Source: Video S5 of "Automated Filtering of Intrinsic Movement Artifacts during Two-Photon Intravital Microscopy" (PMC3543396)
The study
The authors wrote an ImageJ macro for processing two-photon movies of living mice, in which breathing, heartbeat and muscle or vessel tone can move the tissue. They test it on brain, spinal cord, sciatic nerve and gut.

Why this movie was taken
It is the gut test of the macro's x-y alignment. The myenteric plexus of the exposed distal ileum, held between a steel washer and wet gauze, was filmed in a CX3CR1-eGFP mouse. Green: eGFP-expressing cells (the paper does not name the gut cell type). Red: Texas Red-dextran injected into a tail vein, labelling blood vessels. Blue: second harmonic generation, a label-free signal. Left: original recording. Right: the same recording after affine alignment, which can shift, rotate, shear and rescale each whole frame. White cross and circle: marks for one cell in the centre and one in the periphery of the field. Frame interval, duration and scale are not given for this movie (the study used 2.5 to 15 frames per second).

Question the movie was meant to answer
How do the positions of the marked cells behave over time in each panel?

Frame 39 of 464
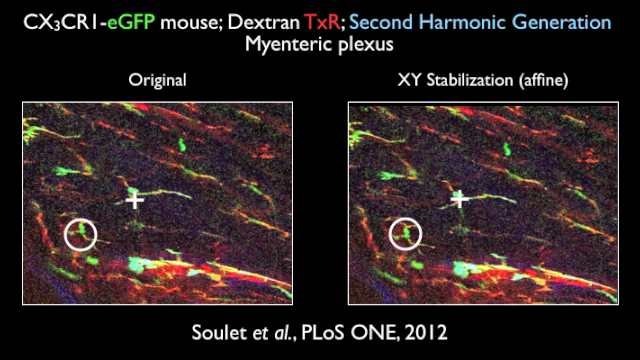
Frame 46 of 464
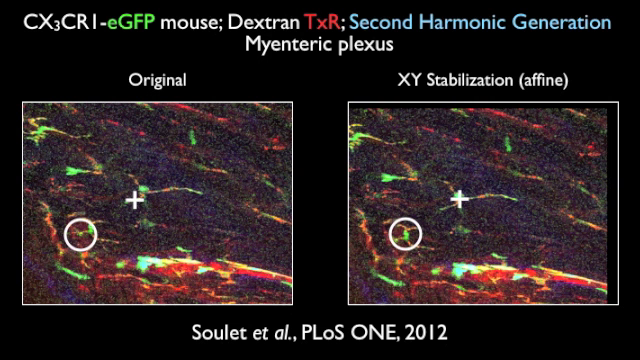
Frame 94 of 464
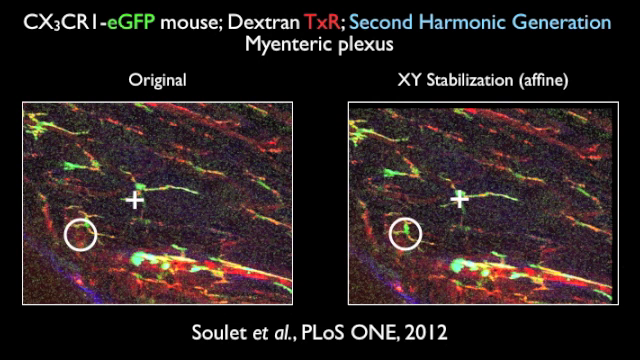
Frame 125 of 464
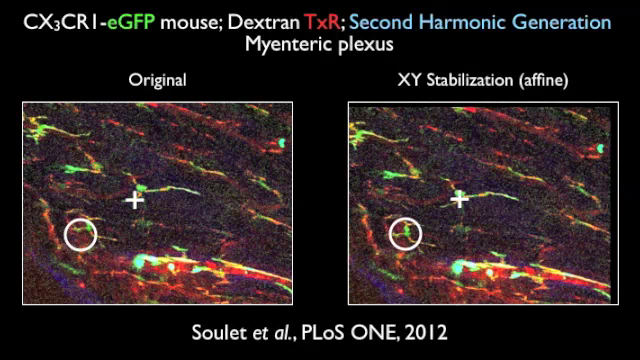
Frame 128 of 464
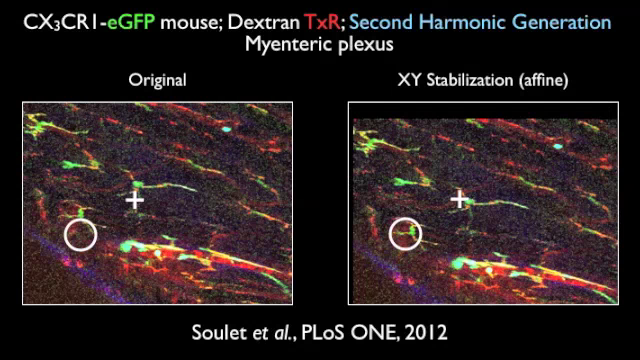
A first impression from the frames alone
Rounded eGFP bodies converge from two opposite sides on one bright eGFP cluster, and none is seen leaving. Seen: rounded bodies advance in single file from near the circle (39-53, 156-163, 248-259, 310-320, 327-344, 437-447). Others come from the opposite direction along the vessel (111-125, 190-204, 266-279, 406-434). All end at the same bright cells and fade or merge there, while branched neighbours stay put. Inference: two small venules may join and dive out of focus under the cluster. A more interesting alternative is that perivascular eGFP cells sit at an entry or capture point for monocytes in the muscle layer. One plane cannot separate these.

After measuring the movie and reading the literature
Blood-borne cells meet at one gut vessel junction
At one spot in the gut wall of one living mouse, about 20 round green cells arrived from two opposite sides and vanished beside a fixed bright cluster without enlarging it, which fits two small blood vessels joining and draining away, though the outlet itself was not seen.

The outlet of this supposed junction was not seen, and no test on a single plane can show it. What can be shown is the arrivals. In the exposed mouse ileum, about 20 rounded eGFP bodies reached one fixed, bright eGFP cluster: about 11 from the left and 9 from the right. On the left 24 of 25 steps go toward the cluster; on the right 22 of 25 do, three are pauses and none goes away. An empty tissue box gave 2 transients in 131 images against 35 in the left lane.

Two details differ from the first reading. The right-hand bodies are not seen travelling the length of the large vessel; in 3 of 9 a body appears in a thin side vessel one image earlier. And at least two bodies stop: one for about 30 images before moving on to the cluster, one at 422-433. Such pauses are what leukocytes do in small vessels.

Do they stay? Away from arrivals the cluster shrinks slightly, from 292 to 270 px. One painted body beside it would add 36-45 px, so retention at its edge would have shown; one painted on the saturated core adds nothing, so retention there would not. All 8 left tracks tested dim on approach, as expected for cells leaving focus, although only 5 widen. Near the cluster the left lane lies on a dextran band; further out the band has no clear peak.

One measurement went against an out-of-plane outlet. Of four isolated bodies below the cluster, 3 follow an arrival within one image (1.1 expected, p=0.04), a link that weakens with longer windows. They may be cells leaving by a lower branch. 'None is seen leaving' should therefore read 'none can be tracked leaving'.

Two blood streams joining and draining, most likely out of plane, is the best account; capture by the eGFP cells is untested and less likely. Transport is probably much faster than patrolling (9-36 um/min), but interval and scale are not given.

The paper uses this recording only for alignment, and Video S1 is the same recording, so there is no replicate. Leukocyte rolling and arrest in small vessels are known, as are extravasation hotspots, though beside mast cells. What is left as new is one example at one site in one mouse.

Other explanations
(1) Same junction but an in-plane exit by a lower branch: about 15%. For: 3 of 4 isolated lower bodies within one sample of an arrival (p=0.04, not robust to window). Against: no linked outward track; 3 similar lower bodies (31, 165, 213) were incoming.
(2) Capture or tissue entry at perivascular eGFP cells: about 8%. For: slowing, pauses, and loss exactly at eGFP cells; painted bodies on the core are undetectable. Against: no retained area beside the core after about 20 arrivals; no cell seen entering tissue. In inflamed cremaster, neutrophil exit sites were not associated with perivascular macrophages (PMC9672103), a different cell and tissue.
(3) Tissue-motion or alignment artefact: about 1%. Against: neighbours fixed, residual under 2.5 px, empty box 2 of 131. Samples at 127-148 (large jolt) were excluded from the fate test.
(4) Extravascular or lymphatic route: about 1%. Against: one-way transport and dextran near the cluster; not formally excluded, as the outer lane lacks a clear dextran peak.

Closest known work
Nearest opened: PMC5742122 (passages read), review of intravital monocyte patrolling, including CX3CR1-GFP mice and mesenteric venules. Same: labelled monocytes in small vessels of living mice, rolling and adhesion. Differs: patrolling is 9-36 um/min and meandering; here transport is one-way, with occasional arrest.
PMC9672103 (passages read): neutrophil extravasation hotspots beside perivascular mast cells in inflamed venules, with no association to macrophages. Same: repeated events at one vessel site. Differs: other cell, tissue, inflammation, and true exit was imaged.
PMC10272736 (passages read): fixed mouse colon; sparse looping muscularis microvessels, a few macrophages near them. Differs: no live flow, no junction.
PMC7067862 (abstract only): CX3CR1+ macrophages on mucosal vessels. PMC5438556 (abstract only): recruitment mostly in venules.
Left as new: one live example of two eGFP streams meeting at an eGFP-marked point in ileal muscle wall. No search hit describes that.

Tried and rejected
S1-to-S5 correlation failed (best 0.38) and was replaced by viewing the same bodies. Scale from Figure 3 failed: the centre cell spans about 22 x 35 px against about 60 x 60 um in the plot. Event-triggered cluster area was weak (about +10-20 px). Red kymograph gave no flow direction. My first statement that lower bodies follow arrivals only as often as chance was too strong and is withdrawn.

